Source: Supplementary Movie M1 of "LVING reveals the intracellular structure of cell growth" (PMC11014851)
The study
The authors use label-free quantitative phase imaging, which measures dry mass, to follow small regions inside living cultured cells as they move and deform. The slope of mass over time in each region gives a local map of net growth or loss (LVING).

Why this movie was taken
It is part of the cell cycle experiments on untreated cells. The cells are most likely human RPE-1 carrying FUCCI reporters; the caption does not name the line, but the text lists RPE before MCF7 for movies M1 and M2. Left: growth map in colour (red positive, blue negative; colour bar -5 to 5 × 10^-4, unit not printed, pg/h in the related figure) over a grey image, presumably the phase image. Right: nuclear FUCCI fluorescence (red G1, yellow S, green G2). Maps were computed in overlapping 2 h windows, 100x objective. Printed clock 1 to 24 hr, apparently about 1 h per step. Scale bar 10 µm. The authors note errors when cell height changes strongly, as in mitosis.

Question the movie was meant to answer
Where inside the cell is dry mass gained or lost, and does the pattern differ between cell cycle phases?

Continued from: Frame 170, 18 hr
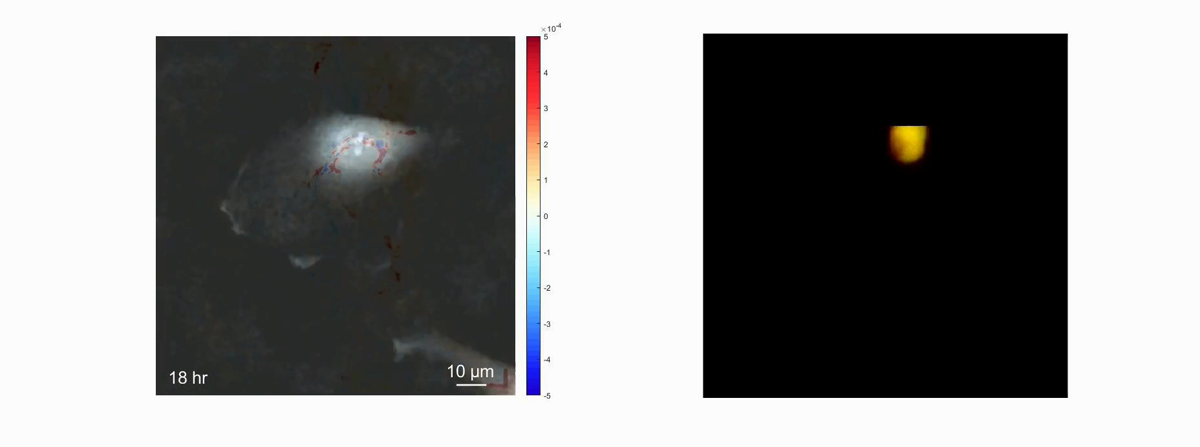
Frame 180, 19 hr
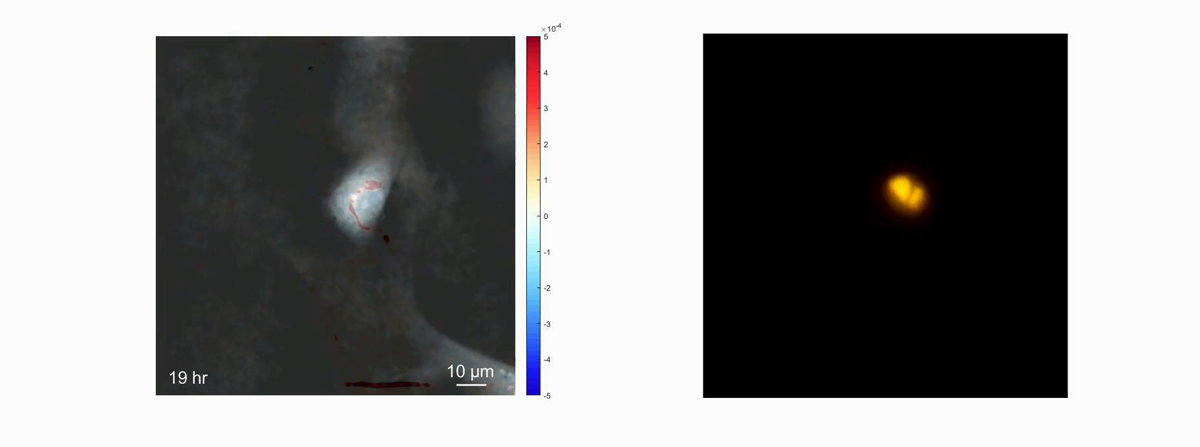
The cell gives up its broad lamella and contracts into a small, dense wedge. Its body moves roughly 16 µm, sideways to the 18 hr lamella rather than straight back from it, probably through actomyosin contraction and adhesion release. A wide, thin band now joins its narrow end to the field edge. It may be this cell's own new front or an incoming cell's process. Another cell enters nearby, and the first neighbour has spread a faint, broad sheet to just below the body; whether they touch is unclear.

The nucleus, whole again in view, is cleft into two lobes. The reporters stay confined to the lobes, which argues against mitotic breakdown and fits folding under cytoskeletal squeezing. Reporter overlap, strong since 16 hr wherever enough nucleus was visible, persists, which keeps S phase likely.

Net gain now forms a thin arc around one side of the nuclear region, almost without flanking loss. This fits perinuclear growth, though thickening could contribute. The straight streak hugs the field edge, as similar streaks did at 13 and 14 hr, so it is probably a tracking limit at the border where the neighbour's mass enters.

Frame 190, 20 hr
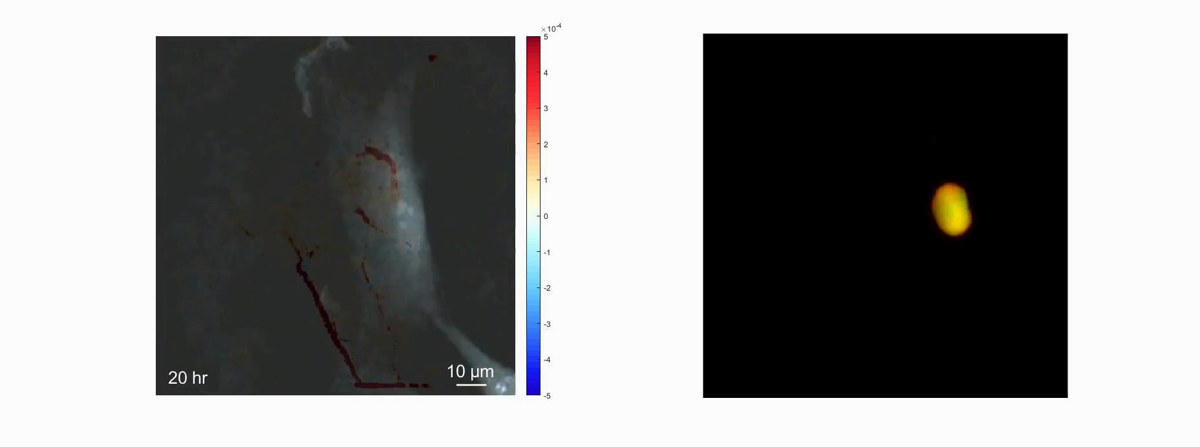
The cell flattens out of its compact wedge and elongates into a broad spindle, probably by actin-driven spreading with new adhesions. Its cytoplasm now fills much of the wide band of 19 hr and ends in a dense, ruffled edge, so that band was probably this cell's own front. The opposite end tapers into a thin process toward the first neighbour, either a tail or a contact with it.

The nucleus has moved about 15 µm and reopened from two lobes into one larger, smooth oval, supporting folding at 19 hr. Reporter overlap stays strong, even greener in places, despite this expansion, so compaction is not its cause and S phase is more likely. It remains provisional, because the reporters appear to be rescaled from frame to frame. The opposed red and green margins probably reflect movement between exposures.

Net gain hooks around one nuclear end with a patch on the flank, again fitting perinuclear growth, though spreading moves cytoplasm too. The long straight tracks outside the body may mark another cell's mass entering within the window; their angular shape and the stretch hugging the field edge also suggest tracking limits.

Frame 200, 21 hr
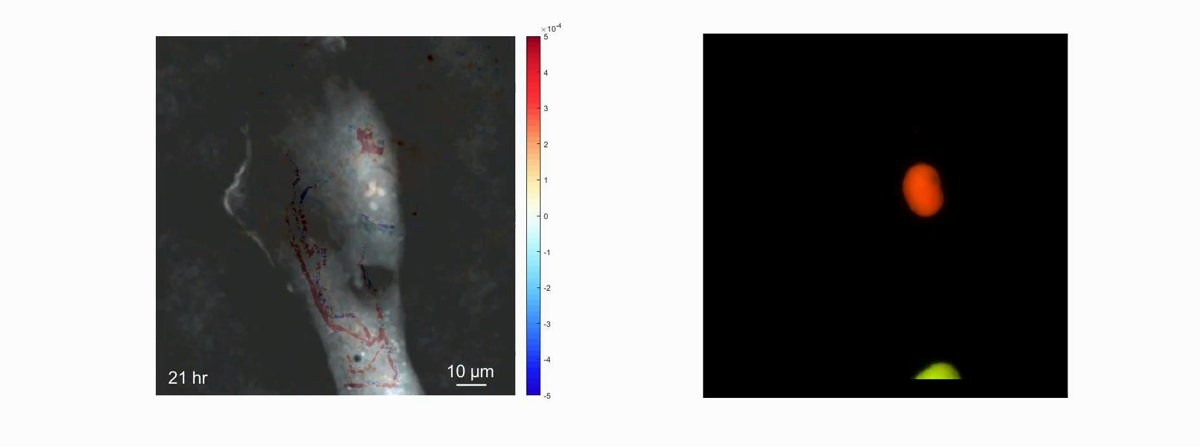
The first neighbour, or another cell from that side, spreads into the field and meets the tracked cell, which has lost its thin process toward it. Their bodies now join around a small cell-free gap, though an adhesive junction cannot be resolved. The tracked nucleus has moved about 11 µm away from the newcomer, a fine, ruffled edge extends on one flank, and the dense edge at the far end has drawn back.

The newcomer's body covers much of the straight gain tracks seen at 20 hr, so those probably recorded arriving cytoplasm, although their angular shape still suggests tracking limits. Net gain in the tracked cell sits at the nuclear end away from contact, with weak gain at the probable nucleoli and loss at the opposite end, so nuclear displacement may contribute.

The tracked nucleus turns orange-red just as a yellow-green one enters. Return to G1 without mitosis is implausible; the display has probably been rescaled to the newcomer, whose S/G2 reporter is about three times as bright as the tracked cell's in the same frame. The tracked cell has therefore accumulated far less of that reporter than the newcomer, so at most it is early in S phase.

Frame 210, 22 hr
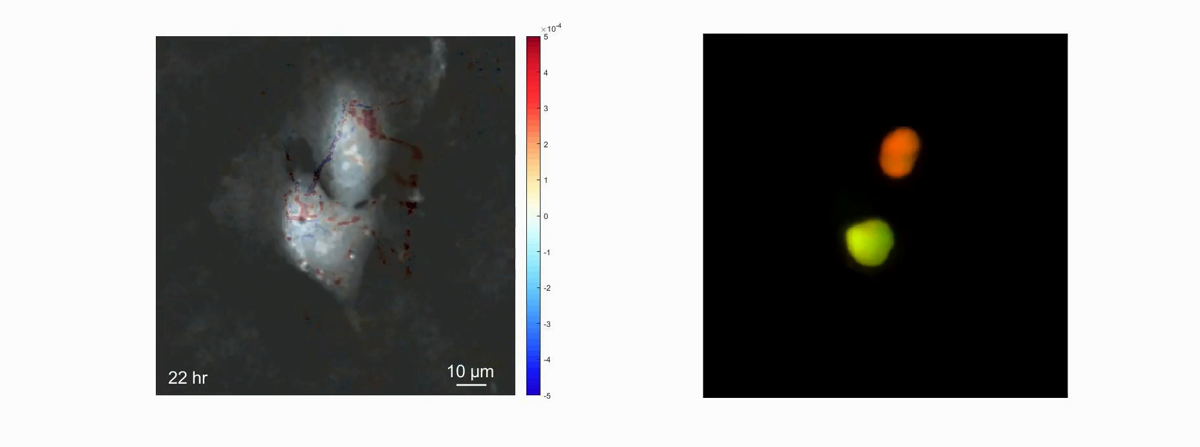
The newcomer hauls its body in behind its front: its nucleus travels roughly 45 to 50 µm toward the tracked cell in one step, and its broad trunk shrinks to a thin, pointed tail. Actomyosin contraction after rear adhesion release probably drives this, with the nucleus sliding into the already spread process. Refractile granules along the rear margin may be vesicles or blebs. The tracked cell also contracts into a dense oval, its nucleus moving about 14 µm away, but it still touches the newcomer at its tapered end.

In the tracked cell, net gain stays at the nuclear end away from contact, with weak gain at probable nucleoli, favouring perinuclear growth. A line of strong loss runs along its flank toward the newcomer, probably where mass has been drawn from the moving edge. The newcomer gains ahead of its nucleus, with loss over the nuclear region, probably reflecting displaced mass. Tracks outside both bodies may mark mass on the move within the window, or tracking error.

With both whole nuclei in one display, the tracked nucleus is orange and the newcomer yellow-green, so the newcomer is probably further into S/G2. The tracked cell's S/G2 reporter is now about half as bright as the newcomer's, up from a third at 21 hr, but its S phase remains unproven.

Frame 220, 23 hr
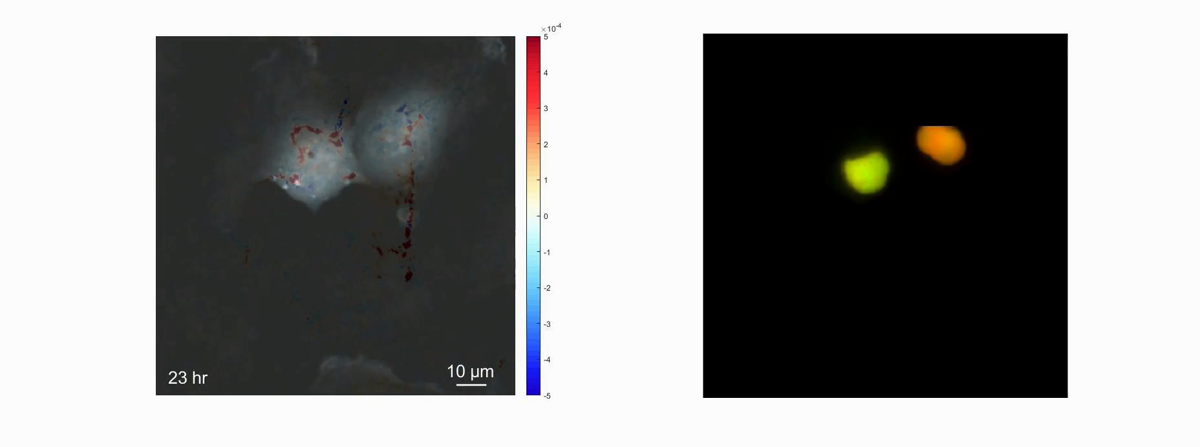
The newcomer keeps advancing and settles beside the tracked cell, moving partly onto the ground that cell has just left. It has pulled in its pointed tail and carried its nucleus roughly 23 µm, probably by actomyosin contraction. Its rear margin now curves inward between sharp corners, as expected of a contractile edge held at adhesions. The tracked cell's nucleus shifts about 14 µm away, yet the bodies meet along a broad side. Unlike at 14 to 16 hr, contact has not yet separated them, though a true junction cannot be resolved. Another cell's edge enters at the field border.

The newcomer's net gain hooks around its nuclear region, while the nuclear loss of 22 hr has largely gone, supporting displaced mass then. In the tracked cell, weak gain and loss mix. Strong gain still follows the same outside line, where only a small dense knob is visible; as at earlier hours, this may be cytoplasm moving through that ground within the 2 h window rather than synthesis.

The tracked nucleus, now cropped, looks yellower, and its S/G2 reporter has risen to about 60% of the newcomer's in the same display. That points toward S phase without proving it. The newcomer remains yellow-green.

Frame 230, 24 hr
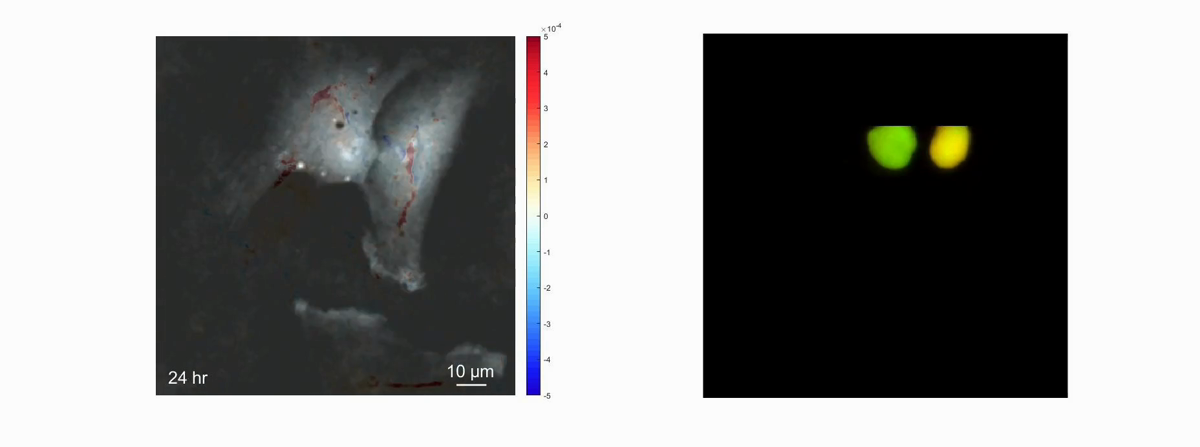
The tracked cell swings its front back over vacated ground: its rounded body stretches into a spindle and sends out a broad arm with a ruffled, probably actin-rich end. The newcomer flattens and spreads, its nucleus moving about 12 µm. The bodies now meet at a short neck with gaps on either side, so contact has narrowed without breaking. A third cell's ruffled edge advances toward the arm.

The arm covers the 23 hr outside gain line, so arriving cytoplasm explains much of it. The tracked cell's gain now runs from the nuclear region into the arm, where flow and growth cannot be separated. The newcomer keeps an arc of gain in its body.

Both cropped nuclei turn greener together, to yellow and green. Shared display scaling could tint both, but it cannot change their comparison within one frame: the tracked cell's S/G2 reporter has climbed from about a third of the newcomer's at 21 hr to equal it, while the newcomer's G1 reporter has fallen from about four fifths of the tracked cell's at 23 hr to just over half. S phase in the tracked cell and late S or G2 in the newcomer are therefore likely. I saw no division.

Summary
This adherent cell, probably RPE-1, stays in interphase and repeatedly repolarises while its dry mass is redistributed. Thin, ruffled fronts, probably actin-driven, alternate with contraction into a dense body (2, 7, 11, 17 and 19 hr) and respreading (3, 6, 12, 18 and 20 hr). Adhesion release and actomyosin contraction probably carry the body and nucleus 10 to 20 µm per hour across ground the cell often reoccupies later. A neighbour whose edge is probably already in view by 6 to 9 hr makes contact at 13 to 14 hr, and the two then separate. Another encounter from 21 hr persists to 24 hr, as the newcomer hauls in its tail and settles alongside.

Net gain recurs beside the nucleus throughout, as expected if ribosome-rich cytoplasm makes more than it loses, although synthesis was not measured. The tracked nucleus goes from orange at 1 hr to mostly yellow by 13 and 20 hr, suggesting movement from G1 toward S phase, though the display is rescaled between frames. Its orange return at 21 and 22 hr comes from sharing the display with a much greener newcomer. Compared within the same frame, its S/G2 reporter then climbs from about a third of the newcomer's to equal it by 24 hr, so S-phase entry is likely. The newcomer, green by 24 hr, is probably in late S or G2. I saw no division.

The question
The movie answers this partly. Through 16 hr about three quarters of the gain inside the cell lies within 5 µm of the nucleus, a zone holding about a third of the cell's area, and most of it is beside the nucleus rather than over it. It often keeps to the same nuclear side through front reversals (1 to 7 hr). Loss is weaker and usually borders gain, suggesting redistribution; no stable site of loss appears. Strong gain outside the body is mostly not synthesis: nearly all of it lies on ground that a cell covers within the next 2 h, so it marks arriving cytoplasm, although streaks along the field edge (13, 19 and 20 hr) probably include tracking error. The cell's displayed brightness also swings with shape, by about two thirds between 2 and 3 hr, too fast for growth, so thickness may bias the maps too. In a companion movie of the same study, less mobile cells also gain mass beside their nuclei, which favours a real perinuclear pattern.

The phase comparison remains unanswered. The perinuclear pattern shows no clear change as reporter overlap rises, and the newcomer shows a similar arc at 24 hr. But phases are uncertain, cells are few and mitosis is absent.

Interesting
First, the cell repeatedly reverses front and reoccupies vacated ground (3, 8, 12 and 24 hr). It could be following matrix or adhesions left behind, or fronts may simply compete. On narrow tracks, some RPE1 cells oscillate and travel somewhat farther on ground other cells have crossed, but their oscillations may have another origin (PMC8257581). The reversals here are clear, but path memory is a guess. Imaging actin, paxillin and fibronectin, then offering fresh or pre-crossed substrate, would test it.

Second, the nucleus notches at 2 hr, splits into two lobes at 19 hr and reopens by 20 hr, probably through cytoskeletal squeezing. I am fairly sure of reversible deformation, though the cause is unproven. Lamin and actin imaging with mild myosin inhibition would test it; a DNA-damage reporter could reveal any cost.

Third, contact is followed by separation at 14 to 16 hr but persists from 21 to 24 hr. Partner identity, contact geometry or cycle stage could decide the outcome. My confidence is low, with two encounters and frequent spontaneous reversals. Many FUCCI-scored collisions with labelled cadherin would test it.

